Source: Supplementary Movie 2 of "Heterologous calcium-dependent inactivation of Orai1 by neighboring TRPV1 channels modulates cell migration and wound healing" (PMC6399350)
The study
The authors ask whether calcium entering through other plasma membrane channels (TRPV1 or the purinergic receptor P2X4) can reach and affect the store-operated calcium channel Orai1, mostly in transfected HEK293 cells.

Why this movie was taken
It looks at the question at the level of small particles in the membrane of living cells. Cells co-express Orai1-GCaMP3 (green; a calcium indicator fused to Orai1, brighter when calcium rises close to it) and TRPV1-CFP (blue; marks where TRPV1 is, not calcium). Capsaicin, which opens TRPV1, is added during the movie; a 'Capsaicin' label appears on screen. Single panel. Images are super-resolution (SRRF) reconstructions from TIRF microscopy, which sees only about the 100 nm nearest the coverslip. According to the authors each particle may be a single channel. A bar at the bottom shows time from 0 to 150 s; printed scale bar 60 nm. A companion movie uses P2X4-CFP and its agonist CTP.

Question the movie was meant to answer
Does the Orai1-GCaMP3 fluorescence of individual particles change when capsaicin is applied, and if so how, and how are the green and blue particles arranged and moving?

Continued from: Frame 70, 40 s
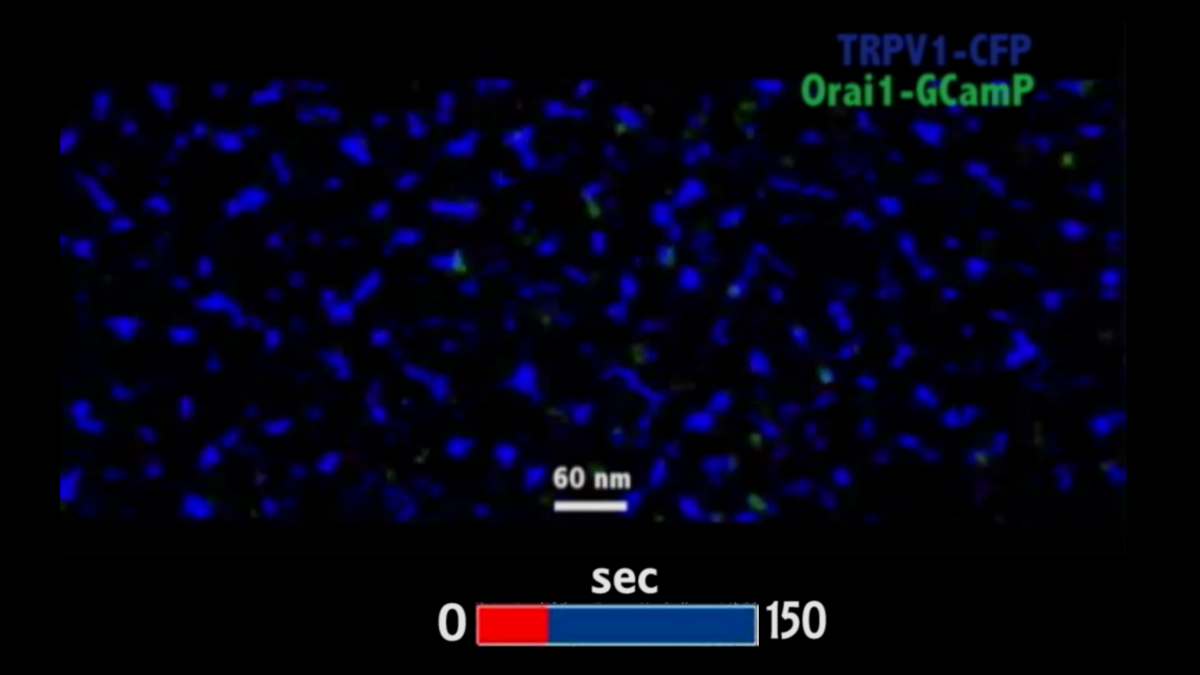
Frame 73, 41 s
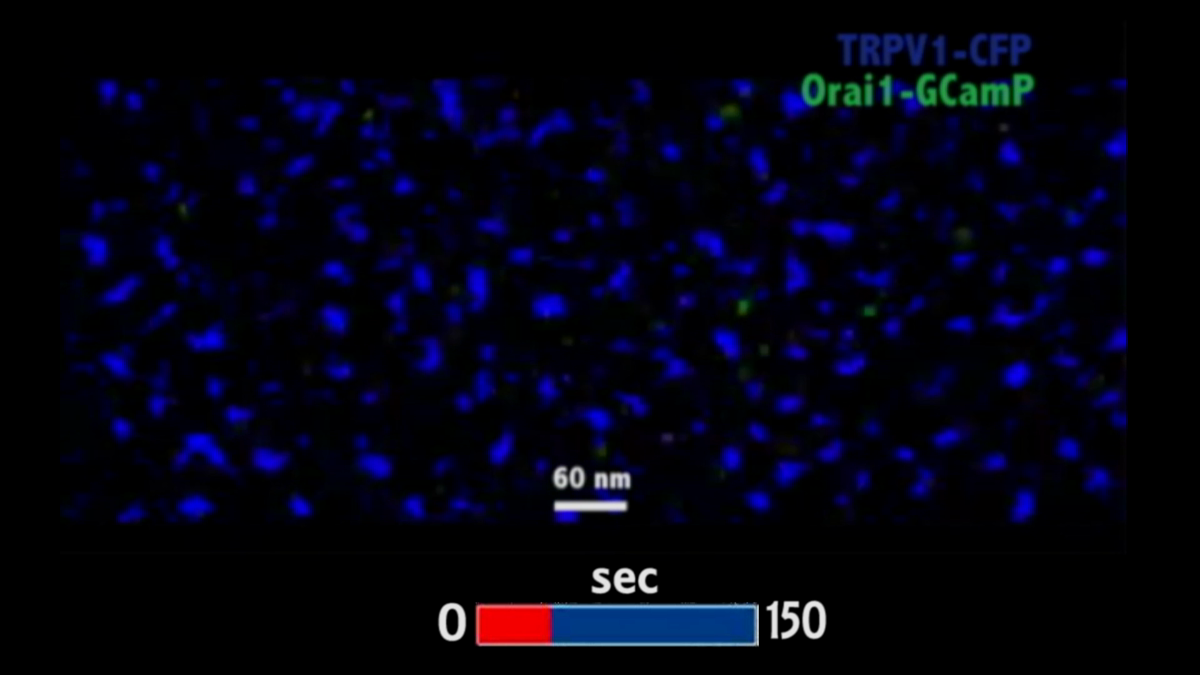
The membrane is still at rest, with no capsaicin indicated, and calcium near Orai1 shows no build-up. The 40 s view holds until about 41 s and is then replaced in one step. The new view has fewer Orai1-GCaMP3 particles, the fewest so far, so the handful that stood out at 40 s was another brief fluctuation on a baseline that is still drifting down.

The Orai1 signals that touched or overlapped TRPV1-CFP at 40 s have no obvious counterparts now. The clearest remaining ones sit in small gaps between TRPV1 patches, and hardly any overlap them. This argues against lasting pairs or steady calcium transfer from TRPV1. TRPV1-CFP remains dense, so the dimmer Orai1 signal is not explained by a general loss of focus. Probably TRPV1 is mostly shut, and any small leak is kept in check by cytosolic buffers and calcium pumps, which this movie does not show.

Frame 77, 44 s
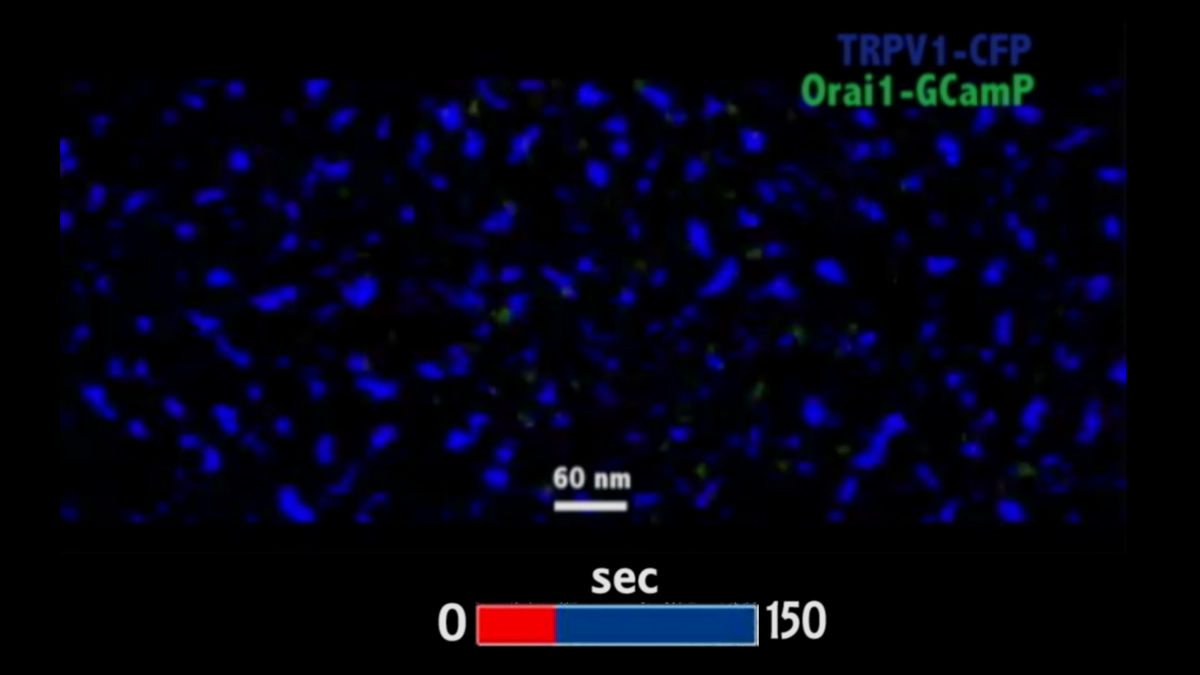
The membrane is still at rest, with no capsaicin indicated, and calcium near Orai1 stays low. The 41 s view holds through 43 s. Its replacement at 44 s shows somewhat more Orai1-GCaMP3 particles, but they are faint and within the earlier baseline scatter, so this is not yet evidence of calcium entry.

The visible Orai1 signals are unevenly spread at 44 s: most lie in the middle of this membrane patch, fewer toward one flank and none in the opposite third, although TRPV1-CFP is dense there. This is not new. That third held under a fifth of the Orai1 particles in the first view and no more than five in any view since 17 s. TRPV1 abundance alone therefore does not predict where Orai1 is visible, as expected if TRPV1 is mostly shut. A lasting difference in Orai1 content or in TIRF illumination of the sensor would explain it most simply. A few Orai1 signals touch TRPV1 patches, including one of the brighter ones, but others lie in gaps, so there is still no consistent advantage to being close to TRPV1.

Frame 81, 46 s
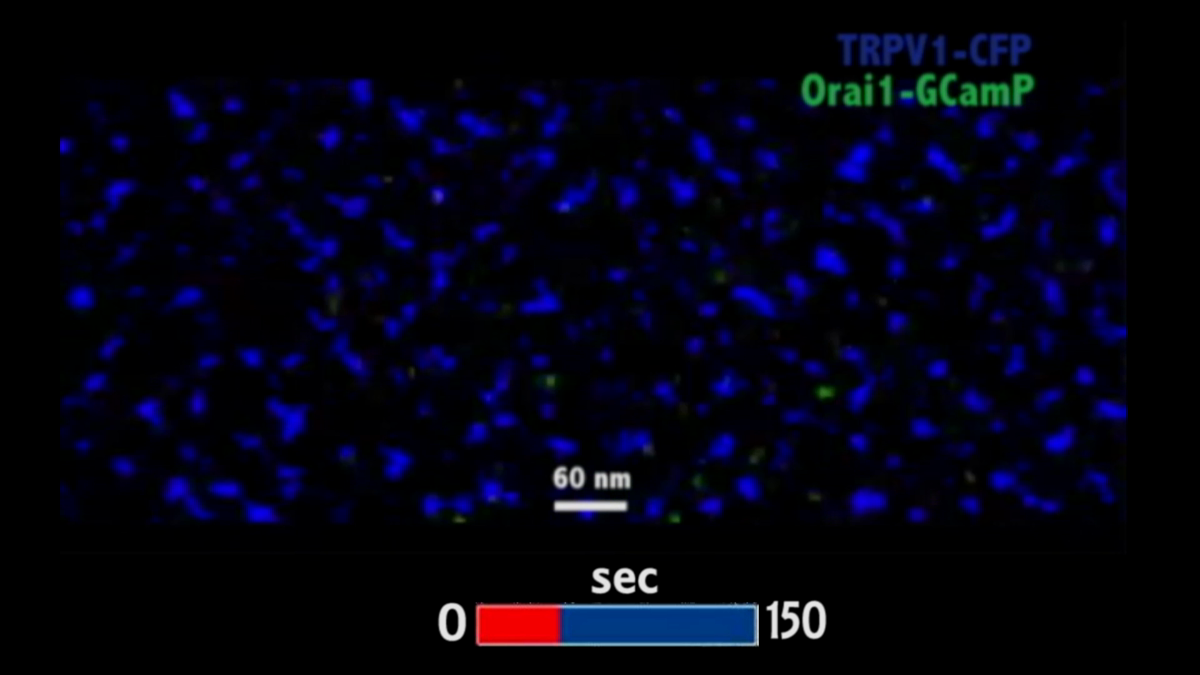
The membrane is still at rest, with no capsaicin indicated, and calcium near Orai1 shows no general rise. A new view at 46 s again has a sparse scatter of mostly faint Orai1-GCaMP3 particles. One stands out in a gap a short distance from a TRPV1 patch, but the few signals overlapping TRPV1 are small and pale. A single brighter particle in one view is within the baseline scatter already seen.

The uneven spread persists in part: the flank that was empty of Orai1 signal at 44 s now has a few faint particles, but the clearer ones still lie elsewhere, while TRPV1-CFP is dense in both. Because this pattern has outlasted every replacement of the particles so far, it is unlikely to be chance and more likely reflects a regional difference in Orai1 content or TIRF illumination. Capsaicin responses are therefore best compared within the same region.

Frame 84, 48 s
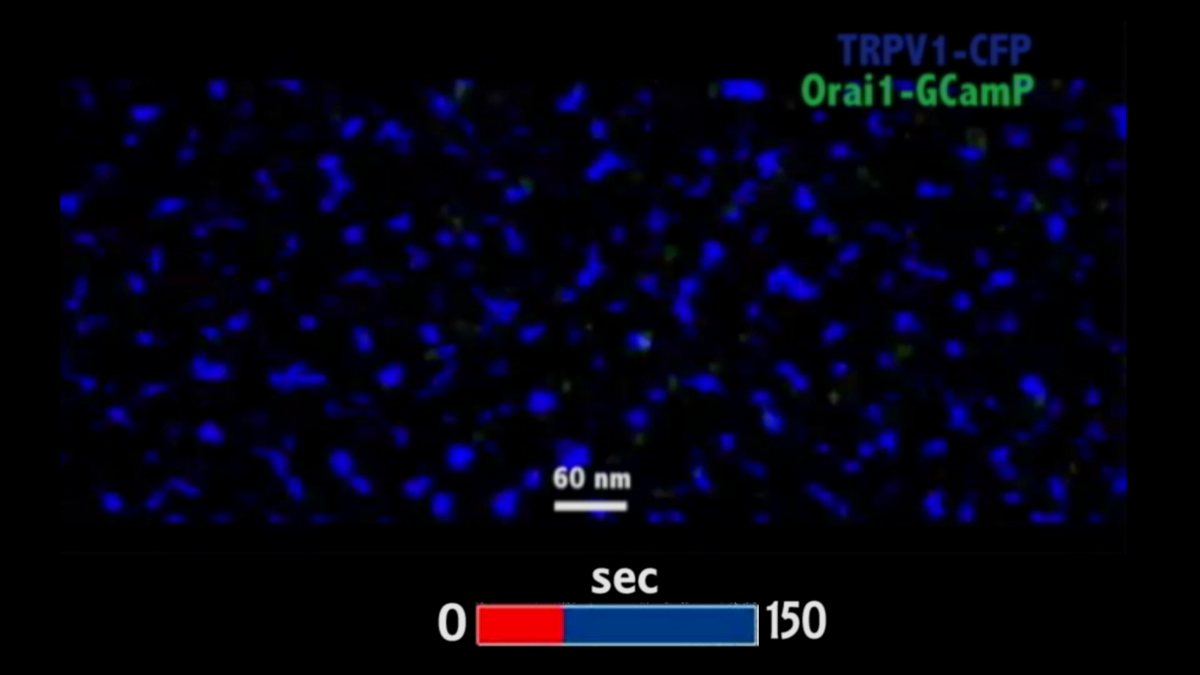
The membrane is still at rest, with no capsaicin indicated, and calcium near Orai1 stays low. The 46 s view holds through 47 s. In its replacement at 48 s the Orai1-GCaMP3 particles are faint, and the one that stood out in a gap has no counterpart. One of the clearest signals now overlaps a TRPV1-CFP patch, but nearly all the other patches have no visible Orai1 signal on them, so this is no sign of calcium generally passing from TRPV1.

The flank poor in Orai1 signal is empty of clear particles again, though TRPV1-CFP is dense there. Its recurrence in view after view points to a real regional difference, most simply in how much Orai1 sensor is present or how strongly it is illuminated. A standing calcium gradient is less likely, because calcium would even out across less than a micrometre of cytosol, if the scale bar is right, well within a second unless a local source maintained it.

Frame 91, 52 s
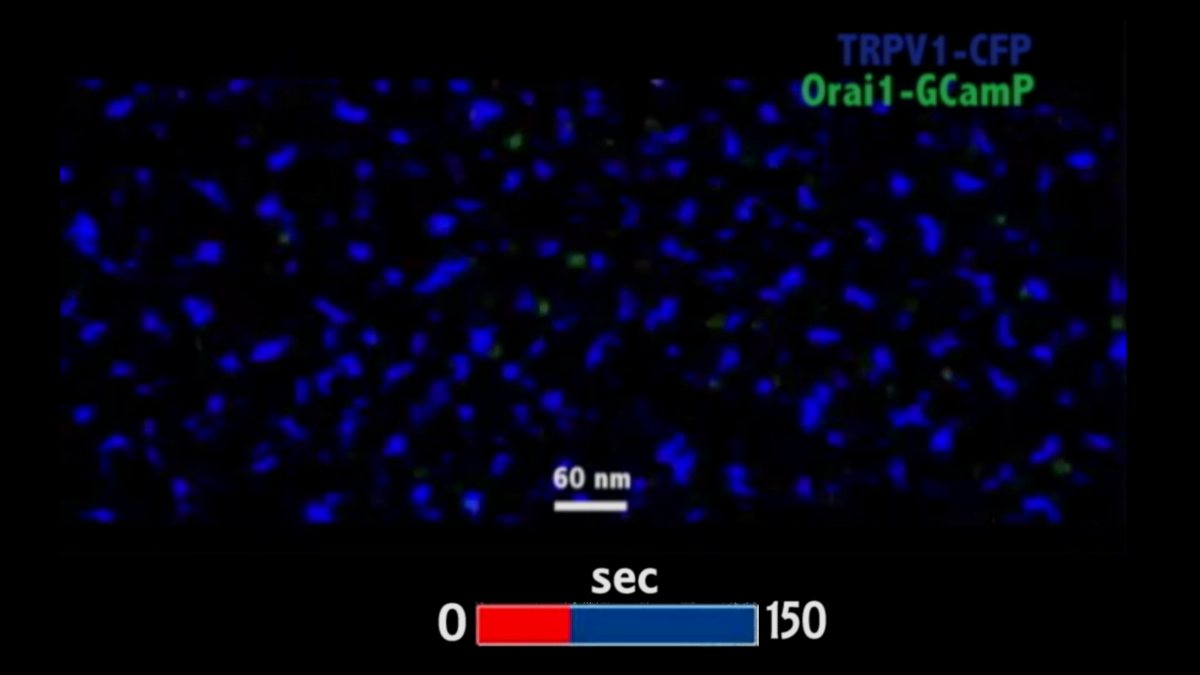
The membrane is still at rest, with no capsaicin indicated, and calcium near Orai1 shows no sustained rise. At 50 s one Orai1-GCaMP3 particle near the edge of the field is clearly brighter and a few small signals sit on the ends of TRPV1-CFP patches. This view is held to 51 s, and none has an obvious counterpart in its replacement at 52 s, so these look like more of the brief baseline variation.

At 52 s a handful of Orai1 particles stand out modestly. One lies right beside a small TRPV1 spot, but others sit in gaps, and most TRPV1 patches still have no visible Orai1 signal. Being near TRPV1 gives no consistent advantage, as expected if TRPV1 is mostly shut.

The region poor in Orai1 signal stays sparse through both new views despite dense TRPV1, which further favours a lasting difference in Orai1 sensor content or illumination.

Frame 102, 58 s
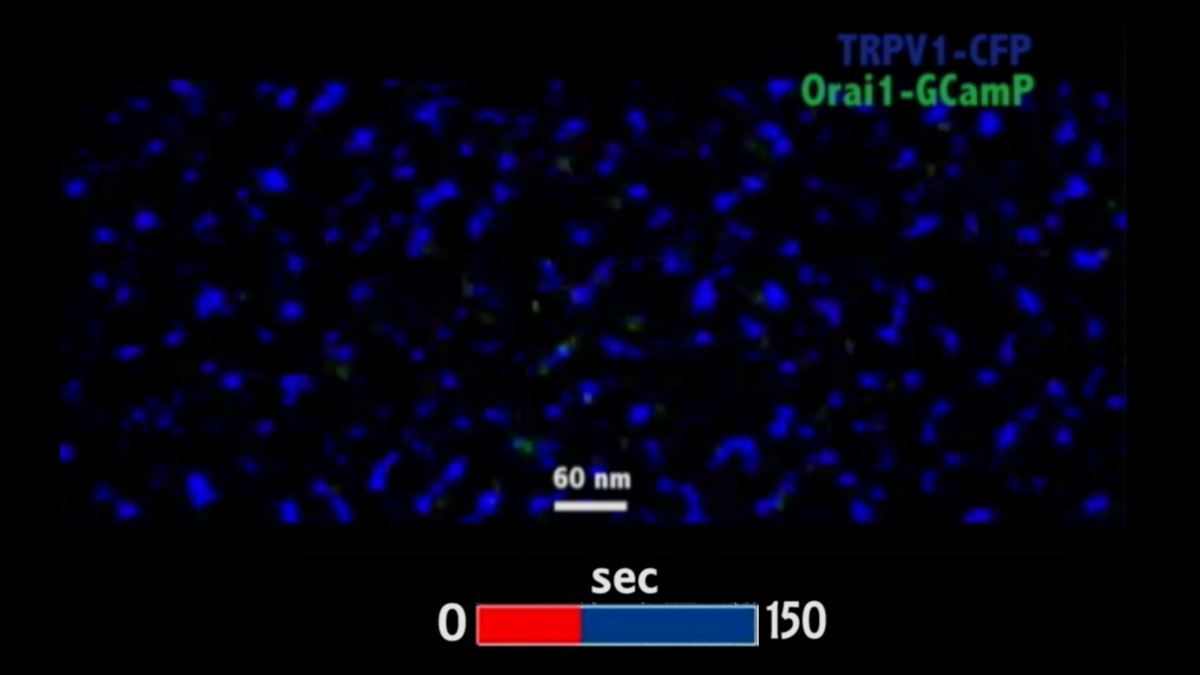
The membrane is still at rest, with no capsaicin indicated, and calcium near Orai1 shows no sustained rise. The particle pattern is replaced at about 54, 56 and 58 s. Orai1-GCaMP3 stays a sparse scatter of faint particles in all three views, perhaps a little more numerous at 56 s. The slow decline has now nearly stopped, at about a fifth of the starting signal, so this is the steadiest baseline so far.

At 58 s several Orai1 signals in the centre of this membrane patch overlap or touch small TRPV1-CFP spots, but they are no brighter than the signals lying in gaps, and nearly all the larger TRPV1 patches have none. TRPV1 is probably still mostly shut.

A few particles appear in the inner part of the Orai1-poor flank at 56 and 58 s, but it still holds only about a tenth of those seen across these three views. The regional difference therefore stands, and a lasting difference in sensor content or illumination remains the simplest explanation.

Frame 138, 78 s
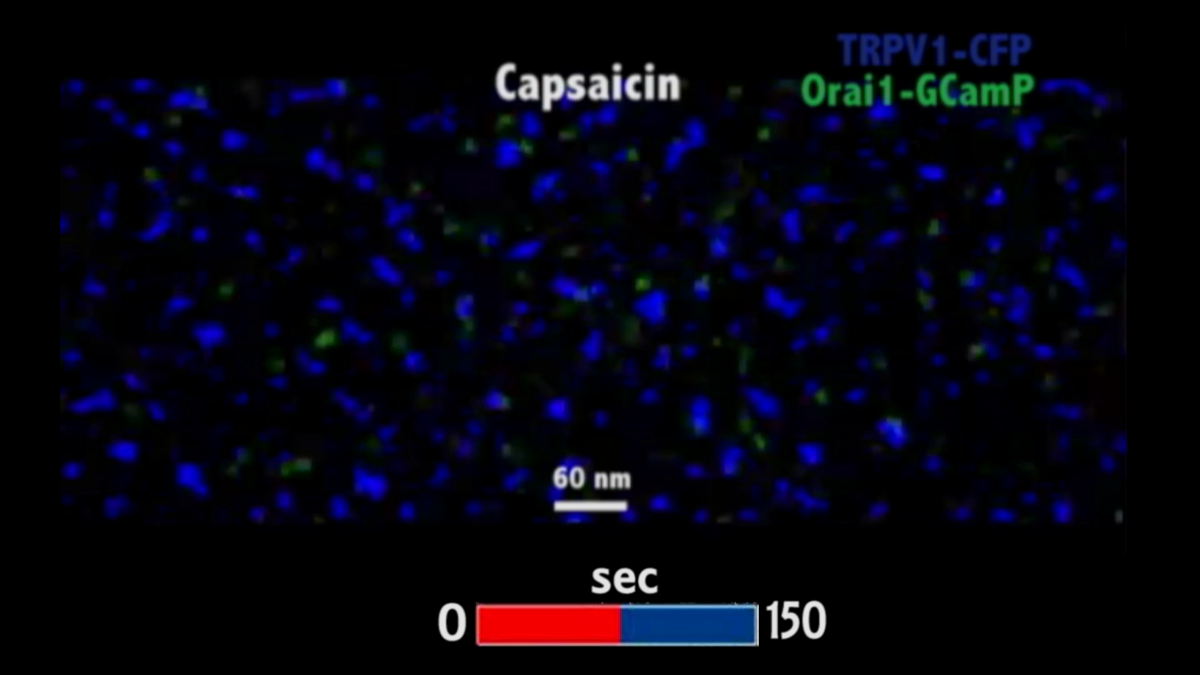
Calcium near Orai1 now appears to be rising, as expected if capsaicin is opening TRPV1. Capsaicin is first indicated at 78 s, when Orai1-GCaMP3 particles are clearly more numerous, and several brighter, than in any view since the baseline settled. The signal was still sparse at 61 and 65 s but already somewhat stronger by 72 and 75 s, so the drug may have arrived before its label, or a spontaneous upward drift may contribute.

The Orai1 signals are spread across the membrane: some touch or overlap TRPV1-CFP, but many sit in gaps. Calcium from many open TRPV1 channels would merge over these short distances, lighting more than the nearest Orai1. Calcium entering through Orai1 itself is not excluded. TRPV1-CFP is no brighter, so a general focus shift is unlikely.

The region I suspected of lacking Orai1 sensor now has several clear particles, so much of its sensor was probably just calcium-free and dim.

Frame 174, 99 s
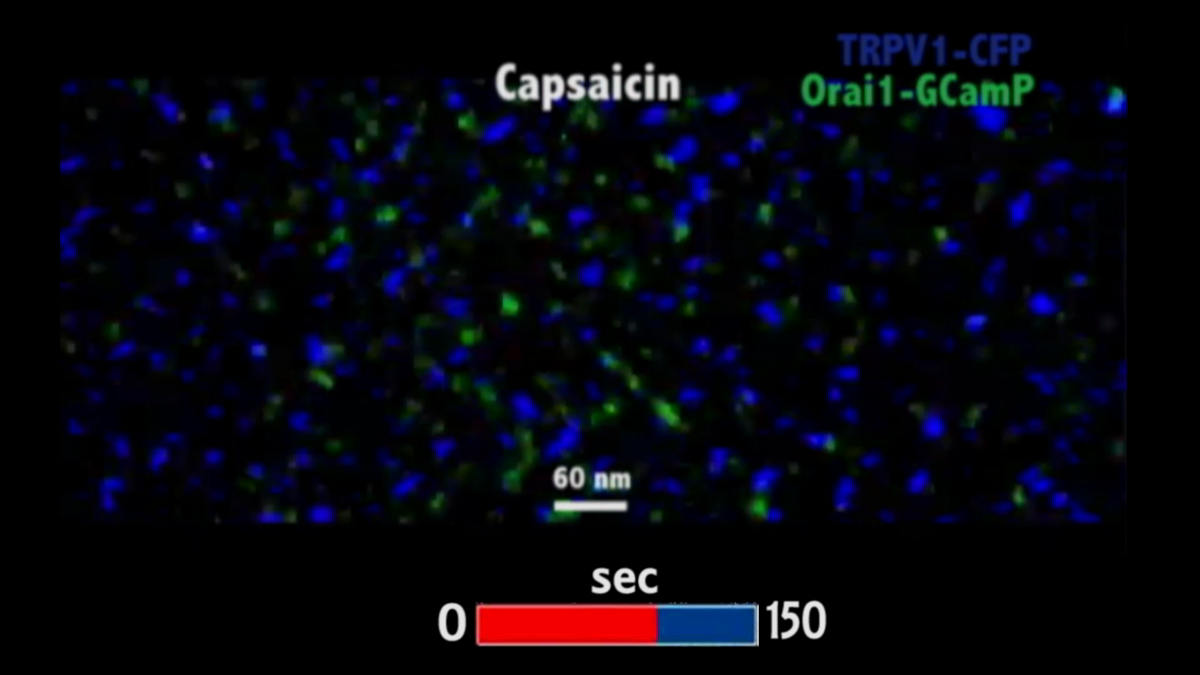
TRPV1 opened by capsaicin is probably now delivering calcium to Orai1. Orai1-GCaMP3 particles become more numerous and brighter to a peak at about 89 s, roughly eight times the pre-capsaicin signal, then stay high through 99 s with only a slight sag. The peak is also well above the first view, so much of the sensor had survived the earlier dimming. In the companion movie Orai1-GCaMP3 does not rise when P2X4's agonist is added, so adding an agonist is not enough. The climb over about ten seconds probably reflects drug arrival and calcium accumulation, since GCaMP3 itself responds within a second. The plateau suggests that entry is roughly balanced by buffering and pumping.

One view, at 96 to 98 s, has about half the usual TRPV1-CFP signal and spots, which recover in the next, while Orai1 stays bright. That is too brief for channel loss and is probably a lapse in recording CFP; it also shows the Orai1 signal is not spill from CFP.

The response is strongest in the centre, but relative to baseline the formerly Orai1-poor flank rises most, about tenfold. Fixed Orai1 density or illumination alone would not shift the pattern, so uneven earlier bleaching or uneven drug arrival may contribute. Orai1 far from TRPV1 is as bright as Orai1 beside it, so calcium probably crosses short gaps without stable pairing. Calcium from stores, or through Orai1 itself, could also contribute.

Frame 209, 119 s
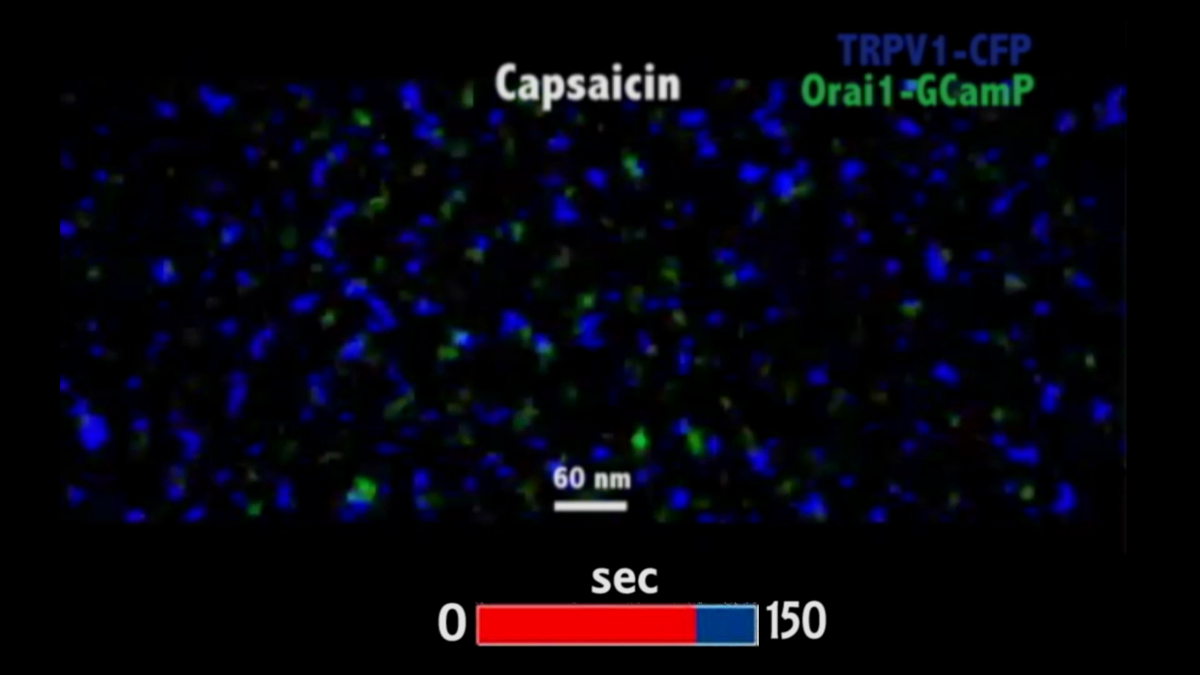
Calcium near Orai1 now appears to be falling from its capsaicin-induced peak, although capsaicin is still indicated. Orai1-GCaMP3 particles stay numerous and bright through about 106 s, then decline unevenly from view to view, and by 119 s about half of the rise is left. That is still several times the pre-capsaicin signal, with particles spread across the whole membrane patch. The plateau I described has therefore ended.

TRPV1 desensitization is a likely cause: in HEK293 cells elsewhere, calcium entering through TRPV1 depletes PIP2 and the capsaicin current falls by half in about 5 s [PMC3279049]. The signal here takes about 30 s from its peak to fall by half, so gradual drug arrival, slow calcium clearance or residual entry would have to stretch it out. Sensor bleaching could add to the fade, since brighter GCaMP3 also bleaches. TRPV1-CFP remains dense and steady, which argues against general defocus or wholesale loss of TRPV1 from the membrane.

Of the brighter Orai1 particles left at 119 s, some overlap or touch TRPV1 and others sit in gaps, so the response is not fading only where TRPV1 is distant. That again suggests shared local calcium rather than fixed pairs.

